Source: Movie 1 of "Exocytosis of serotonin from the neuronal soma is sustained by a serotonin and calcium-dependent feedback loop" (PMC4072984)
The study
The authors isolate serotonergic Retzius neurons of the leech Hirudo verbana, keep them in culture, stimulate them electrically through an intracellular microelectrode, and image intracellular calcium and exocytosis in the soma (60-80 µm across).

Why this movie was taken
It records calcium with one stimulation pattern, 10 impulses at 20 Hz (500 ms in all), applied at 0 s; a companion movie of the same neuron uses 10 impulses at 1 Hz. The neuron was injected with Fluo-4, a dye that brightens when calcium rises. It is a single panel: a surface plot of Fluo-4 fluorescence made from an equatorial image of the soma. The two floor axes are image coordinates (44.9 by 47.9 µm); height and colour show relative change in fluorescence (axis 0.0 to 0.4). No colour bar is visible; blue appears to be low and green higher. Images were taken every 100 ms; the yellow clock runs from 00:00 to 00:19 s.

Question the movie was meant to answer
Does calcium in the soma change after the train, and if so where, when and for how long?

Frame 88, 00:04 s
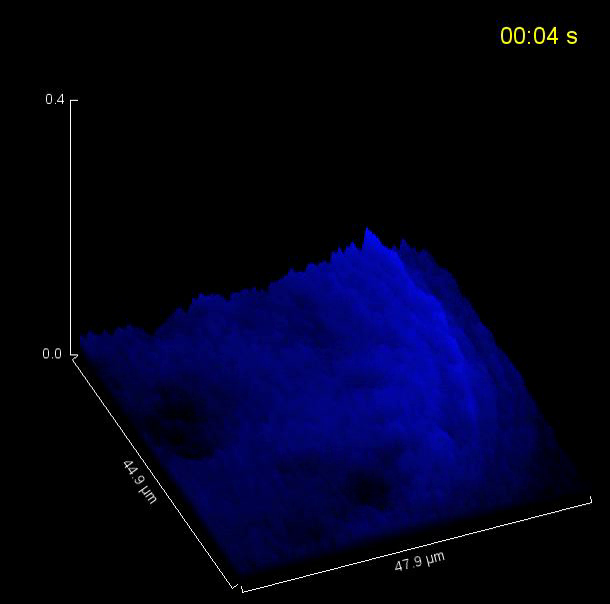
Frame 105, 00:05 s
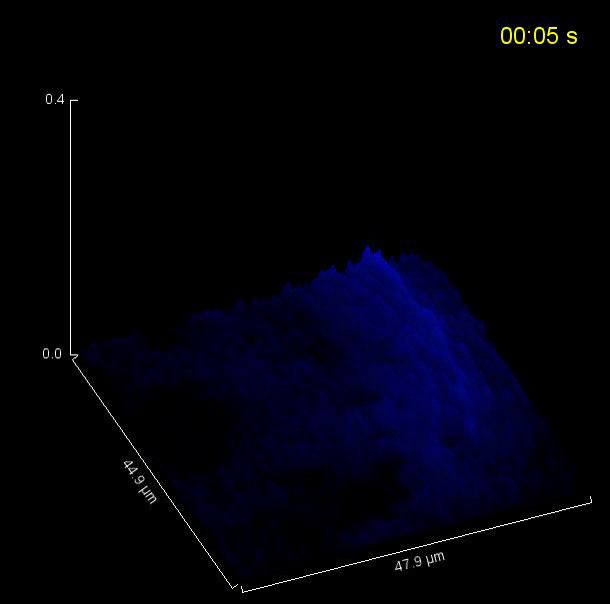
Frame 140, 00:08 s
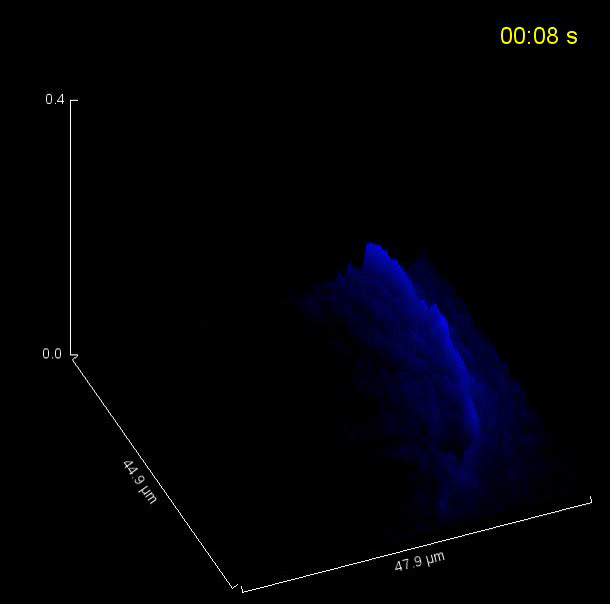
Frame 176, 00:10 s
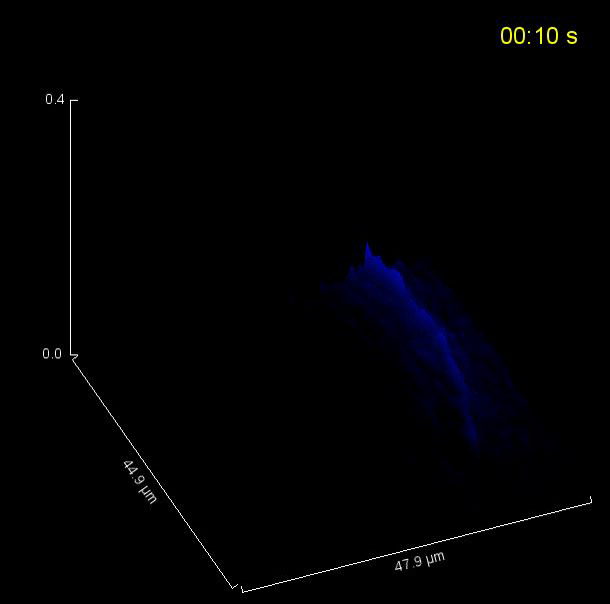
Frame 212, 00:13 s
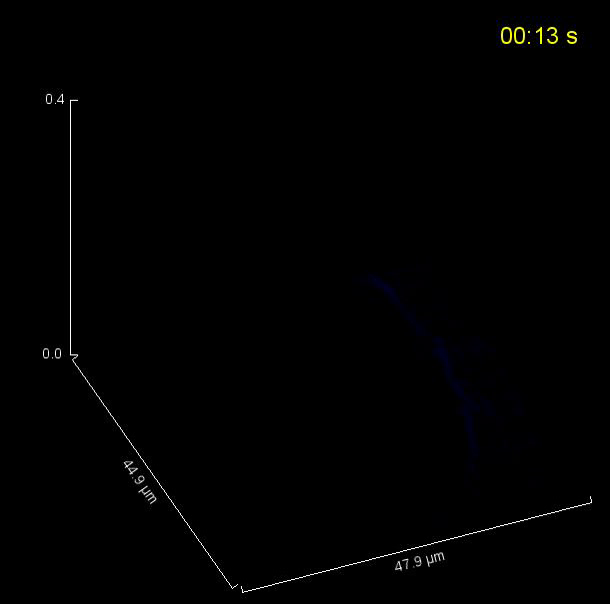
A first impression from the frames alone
The rim turns upward about 6.5-7 s after the train while the interior keeps falling. The frames show the crescent reaching a low near frame 120, then becoming a sharper and brighter ridge a few micrometres wide by frame 128. It holds near 0.03 until almost 10 s while the band just inside it dims. Passive clearance of one load should not reverse at the rim alone, so a delayed local source is likely. Earlier work on these neurons describes serotonin-receptor, phospholipase C and IP3-driven release from peripheral endoplasmic reticulum. Large-scale somatic exocytosis usually starts tens of seconds after stimulation, so this onset looks early for that loop. The time of onset is therefore the open point. Focus or edge movement is not excluded.

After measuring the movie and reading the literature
Late rim brightening is real; its cause unproven
About seven seconds after a brief stimulus, the calcium-dye signal at the edge of one leech neuron rises again while the interior keeps fading; the paper already reports a small edge calcium signal starting from 6.6 s, but this one movie cannot show whether the bump is calcium release or a slight shift of the cell edge.

What cannot be done comes first: no raw images, reference dye, drug test or second 20-Hz movie is available for this cell, so the cause of the rim signal is untested. Everything below concerns one neuron and one train.

A 10-impulse, 20-Hz train floods the soma with calcium, which then clears. The first reader saw the rim turn upward near 7 s while the interior kept falling. This is correct for the deep interior. After mapping the plot to the floor plane, rim height falls to about 0.021 at 6.8 s and rises to about 0.035 at 8-9.6 s, while the region 8-12 um inside drops from 0.006 to 0.001; the band 4-6 um inside briefly rises a little before falling. All six rim segments take part, and the change is far above a quiet but only 1.4 s baseline. The rim then fades and returns: three complete peaks and a fourth rise starting.

The source paper already describes this class of signal. Its 'small Ca2+ transient' is submembrane, detectable 6.6-24.0 s after train onset, and abolished by serotonin-receptor or phospholipase C block. The Movie 1 legend announces it. That answers the reader's worry that 7 s is too early. But in this cell the authors mark 16.5 s, and their 9.1 s panel shows no crisp ridge. Their plotted trace has small unmarked earlier humps by eye. Figure 3's traces are too coarse to decide.

Two checks bear on an edge artefact, and neither settles it. In the 1-Hz control of the same neuron, where the small transient should be absent, one of nine inter-impulse intervals shows a clear rim-only rise while the interior falls (6.5-7.1 s); two are ambiguous and six show none. The first impulse there is itself rim-only, so a thin ridge can be ordinary calcium. In the main movie the ridge centroid shifts outward by about 0.37 um during the turn and tracks amplitude (r = 0.47), which edge movement would give, but so would decay of the inner shoulder. Abrupt collapses, faster than the published 2.0 s decay, are unexplained.

I put the published small transient at about 47%, edge fluctuation at 40%, a serotonin-independent rim fluctuation at 10% and a pure display effect at 3%. These are judgements.

Verdict: the observation is confirmed; its cause cannot be told from this movie; the phenomenon and its onset range are in the source paper. What is left is a detail: in this cell the rim signal appears repeatedly from about 7 s, earlier than the event the paper marks.

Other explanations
A. Edge-signal fluctuation from slight movement, focus or registration error, about 40%. For: the ridge centroid moves outward from -0.28 um (6.7 s) to +0.09 um (8.4 s), and centroid correlates with amplitude (r = 0.47, n = 87 sampled frames). In the 1-Hz control, rim intensity rises 13 to 47 from 6.47 to 7.07 s while the strip inside falls 12 to 1, and a ridge lingers to 11.3 s then falls 64 to 20 in 0.2 s. Against: the centroid shift is also expected as the inner shoulder decays; 6 of 9 control intervals show no such rise; the 1.07-1.87 s control rise starts when impulse 2 is due, and impulse 1 itself is rim-only (35 at the rim, 0 inside), so that rise may be ordinary calcium; baseline quiet; images were aligned with StackReg.
B. Submembrane calcium fluctuation not dependent on serotonin, about 10%. Would fit both movies; untested.
C. Display effect alone, about 3%. The rise survives mapping to the floor plane, but zero-clipping sharpens the ridge and hides negative values that edge movement should give.

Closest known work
PMC4072984 (source, opened; not read to the very end) is nearest: same cell type, stimulus, rim location and onset range, with receptor and PLC block. What is left as new is only that this cell's rim turns at about 6.8 s and returns repeatedly, before the 16.5 s event the paper marks. PMC4455765 (opened at passages): shell-restricted calcium feedback; no 7 s rim turn in those passages. PMC8836226 (opened at passages): 5-HT2/PLC/IP3 calcium source; no repeating early rim signal in those passages. PMC12898036, PMC6003215, PMC8119753: listings only. Three searches gave nothing closer.

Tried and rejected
Corrections to my first draft: it put edge fluctuation first (50%) and said a control ridge climbed 'between impulses' from 1.07 to 1.87 s. Going through every interval, that rise starts when impulse 2 is due, and only 1 of 9 intervals is clear; a second ambiguous case is small (4 to 18 at 3.73-4.07 s, just before impulse 5's main response). The draft also said the ridge moved no more than 0.15 um; the completed measurement gives about 0.37 um outward during the turn.
Rejected: splice; global brightness change (interior falls while rim rises); projection shift.
Not completed: segment-by-segment comparison of the four episodes (script error); digitising Fig. 2D (a check returned nothing). Lower and upper rim vary partly separately (r = 0.51; lower rim leads at 14.1 s, upper at 10.7 s), which fits either patchy release or directional movement. dF/F scales of the two movies were not matched, so amplitudes were not compared.

